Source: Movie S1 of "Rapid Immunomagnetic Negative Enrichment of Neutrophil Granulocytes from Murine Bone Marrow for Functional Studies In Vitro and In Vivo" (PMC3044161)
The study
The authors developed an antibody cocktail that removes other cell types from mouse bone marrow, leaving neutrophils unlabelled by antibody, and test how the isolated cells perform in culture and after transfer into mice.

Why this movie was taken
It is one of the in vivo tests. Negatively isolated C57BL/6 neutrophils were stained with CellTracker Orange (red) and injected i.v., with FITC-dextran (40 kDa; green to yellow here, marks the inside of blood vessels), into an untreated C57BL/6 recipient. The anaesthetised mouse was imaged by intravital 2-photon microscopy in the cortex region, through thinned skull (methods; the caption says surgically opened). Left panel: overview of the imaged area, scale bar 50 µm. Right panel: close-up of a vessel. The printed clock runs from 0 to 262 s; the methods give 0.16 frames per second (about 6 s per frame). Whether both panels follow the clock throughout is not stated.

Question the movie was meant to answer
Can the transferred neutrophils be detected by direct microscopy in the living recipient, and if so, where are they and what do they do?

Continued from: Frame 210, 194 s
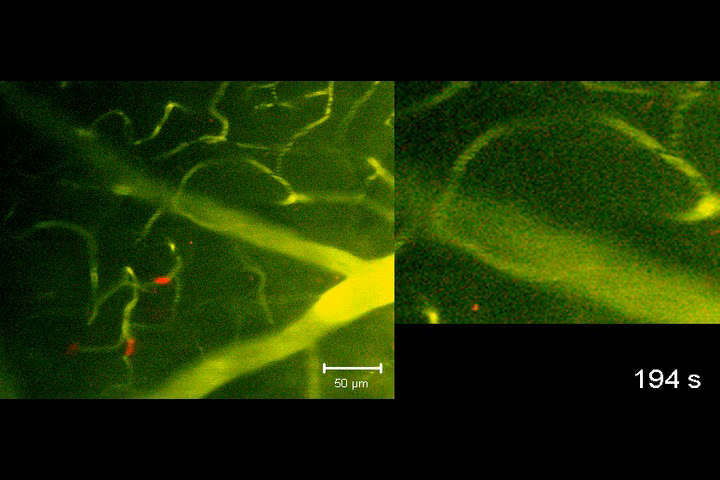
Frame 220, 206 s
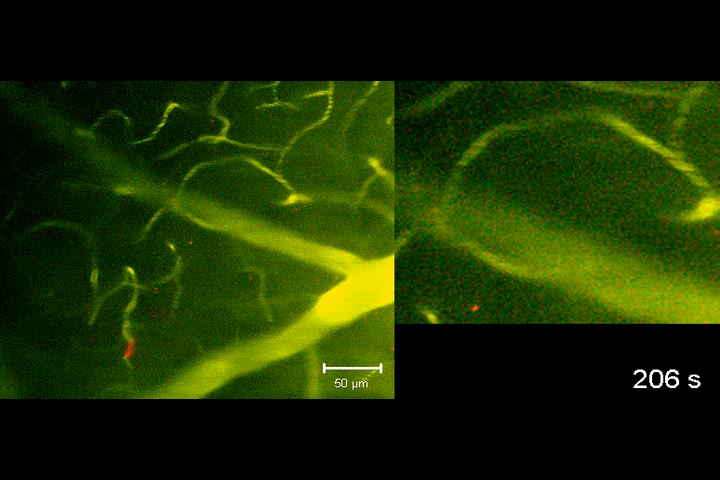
The capillary network lets one transferred neutrophil go within seconds while another stays just beyond the branch. The cell that appeared at 194 s is gone by 200 s, so the linking capillary close to the first neutrophil's junction holds this one for less than about 12 s. It lay some 15 µm from where the first cell stuck, so its quick passage may reflect a wider place as well as cell stiffness, local pressure or weak adhesion.

A CellTracker Orange-positive neutrophil occupies the mouth of the narrow capillary through 206 s, about 19 s in all. It creeps some 2 µm farther by 200 s and then stops, with its far end tapering into the lumen, suggesting a tight fit. The cell from the linking capillary could have replaced it unseen between scans, but steady holding is simpler.

The dim body in the side capillary disappears by 206 s after some 40 s, and in the same scan the side branch loses more than half its dextran signal. That is what release followed by red-cell refilling would look like, but another fine branch fades briefly too, so a focus shift could contribute. Red-cell stripes continue in the loop, supporting lasting reperfusion, and no cell visibly leaves the blood.

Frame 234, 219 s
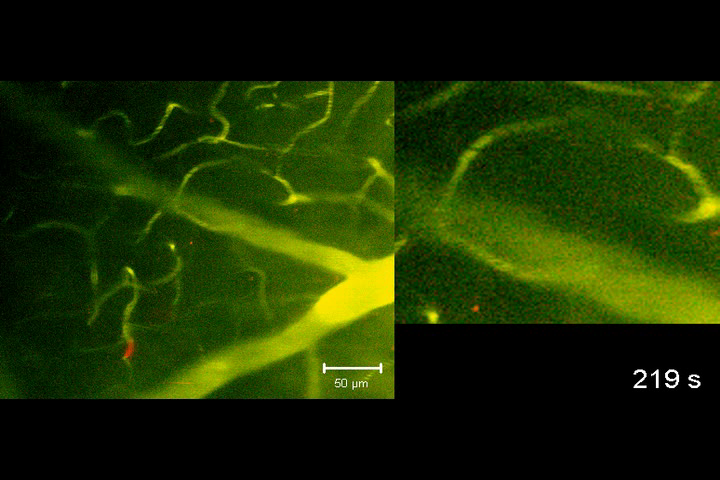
Transferred neutrophils are now behaving in two very different ways: one stays held in a narrow capillary while others probably race through the large vessels. The CellTracker Orange-positive neutrophil at the mouth of the narrow capillary keeps its place and tapered form through 219 s, about 32 s in all, approaching the roughly 40 s stall seen earlier some 15 µm upstream. Plasma remains visible just upstream, and the cell does not visibly leave the vessel.

At 212 s a thin labelled streak lies within the large vessel beside the loop, and at 219 s another crosses the lower large vessel. Both are longer than a neutrophil, as expected if a cell travels far during a scan line or two, although neither gives a reliable speed or direction.

The loop still holds striped plasma at 212 s, but at 219 s about 25 µm of its descending arm goes dark, while the arm behind is smooth and bright and the branch joining below keeps its plasma. The same stretch darkened in the same way at 62 s. Neighbouring capillaries keep their form, so a brief plug of packed red cells or an unlabelled host leukocyte is likelier than a focus shift.

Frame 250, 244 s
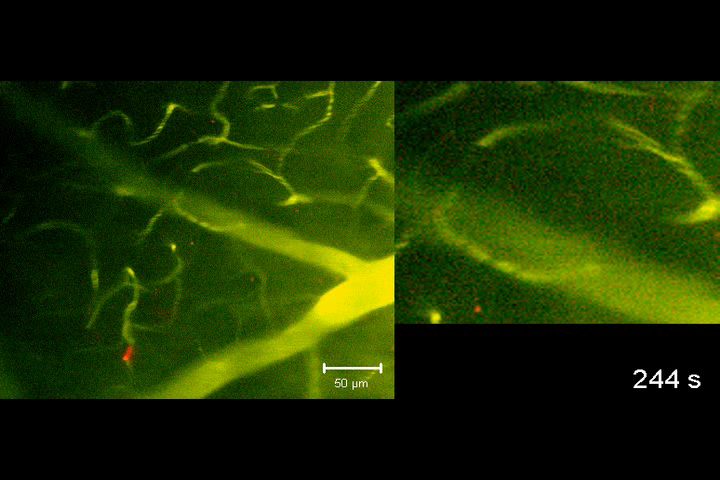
The neutrophil at the mouth of the narrow capillary stays trapped while blood in the loop capillary is probably becoming obstructed again. The trapped cell has now been held for about 57 s, longer than the roughly 40 s stall seen earlier just upstream. By 244 s it is shorter: its rear has moved up a few micrometres while its front has advanced less. That fits pressure from behind against a tight lumen, though the cell's own contraction could do the same. It does not visibly leave the vessel.

Fine red-cell stripes cross both loop arms at 225 s, so the dark stretch of 219 s cleared within one scan. A new dark gap then moves along the loop in the known flow direction: at 231 s it lies where the feeding capillary meets the loop, by 237 s smooth plasma ahead of it ends sharply in the first arm, and by 244 s that end lies roughly 20 µm nearer the top. At 2 to 3 µm/s this resembles the labelled neutrophil's passage, and at 244 s the gap is about 16 µm long, close to that cell's length, with plasma on both sides. No labelled cell is present, so an unlabelled host leukocyte or a pack of red cells is probably advancing. At 237 s another labelled streak in the large vessel probably marks a fast neutrophil.

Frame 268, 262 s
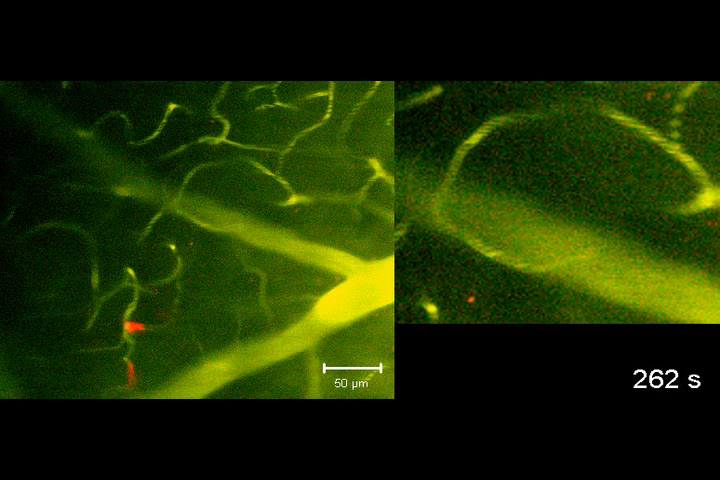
The neutrophil at the mouth of the narrow capillary finally yields after about 63 s, squeezing onward just as another neutrophil lodges upstream. It has barely moved by 250 s; its front then advances about 8 to 9 µm in each of the next two scans while its rear lags, stretching the cell to roughly 20 µm. This pace, near 1.4 µm/s, exceeds usual crawling and again favours pressure pushing a soft cell through a tight lumen.

The new arrival sits from 250 s at the very spot of the earlier 40 s stall, so this place is a repeated stopping point. By 262 s it bulges about 6 µm into the opposite capillary, perhaps starting along that route while the squeezing cell fills the way ahead. Elsewhere, a labelled body appears at 250 s in a fine arched capillary near the trunk; at 256 s a labelled body about 20 µm long and thin lies along the same arch, and by 262 s nothing remains, suggesting one or two neutrophils passing in single file.

The loop's red-cell stripes return by 250 s, so the dark gap of 244 s moved on or dispersed within one scan. Transferred neutrophils are therefore detectable here, circulating and stalling reversibly, with no visible extravasation over 262 s.

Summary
Blood pressure drives transferred neutrophils through cortical capillaries that they barely fit, so they deform, stall and move on. One cell sat at a capillary junction from 0 to at least 112 s, its visible part shrinking from about 19 to 8 µm, and had gone by 118 s, when a possibly identical cell sat at a branch downstream. That cell was held for about 40 s, then left. Another entered the loop capillary by 118 s and moved in steps of up to about 2 µm/s. At 143 s a dark, probably red-cell-packed stretch lay behind it and smooth plasma ahead. It tapered at 181 s and had left by 187 s, when red-cell flow returned. A further cell, held from 187 s about 15 µm beyond the branch stall, was squeezing into a narrow capillary by 262 s, with another lodged at the branch itself. Brief streaks probably mark faster cells.

One correction: the 262 s close-up repeats the 0 s image, so it cannot show late flow. My late account of the loop must rest on the 250 and 256 s scans and on the overview, where the loop is filled at 262 s.

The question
The movie answers detection clearly: CellTracker Orange-positive cells of neutrophil size stand out individually at 0, 143, 181 and 262 s. It answers location largely: the loop cell lies in line with dextran-filled plasma at 143 and 181 s, so it is inside the capillary, and the branch cells at 262 s fit the same position. Dim cells in faint vessels are less certain. It answers behaviour partly: cells circulate, stall reversibly and squeeze onward, with no visible extravasation over 262 s in this untreated brain. Scans 6 s apart miss fast cells and leave identities uncertain, and the slow disappearance of the first cell could include slipping out of the imaged plane. Dextran signal between the vessels creeps upward while that in the trunk falls about 8%, from slow leakage or a loss of focus. Adhesion, normality compared with host neutrophils, and recruitment to inflammation are untested.

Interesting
1. Neutrophils stalled around one branch but not all at one point: about 40 s at the branch, 63 s at a narrow mouth 15 µm beyond, and a new cell back at the first spot at 250 s; one nearby cell left within 12 s. In other mice most cortical capillary stalls last under 8 s (PMC10495839), so these are long. Narrow lumen, low pressure or sticky endothelium could explain them. Repeated use of the branch is fairly sure; the cause is not. Faster imaging with measured diameters, and blocking of integrins or Ly6G, would separate these.

2. A slow neutrophil probably sorts blood, queuing red cells behind and letting plasma pass (143 s), with recovery after exit. I am moderately sure; one side branch was also plasma-bright early on with no labelled cell present. Labelled red cells and line scans could measure flow, and oxygen sensors would show whether tissue is affected; elsewhere, cortical stalls rapidly lower capillary oxygen (PMC12340613).

3. The loop's descending arm darkened at 62 s and again at 219 s without a labelled cell, and from 231 to 244 s a dark gap, finally about 16 µm long, advanced along the loop in the flow direction. Neighbouring capillaries stayed in focus, so unlabelled host leukocytes or red-cell clusters are likelier than a focus shift. Labelling host leukocytes and collecting small z-stacks would test it, and uninjected mice or transferred untreated neutrophils would show whether transfer or isolation alters stalling.

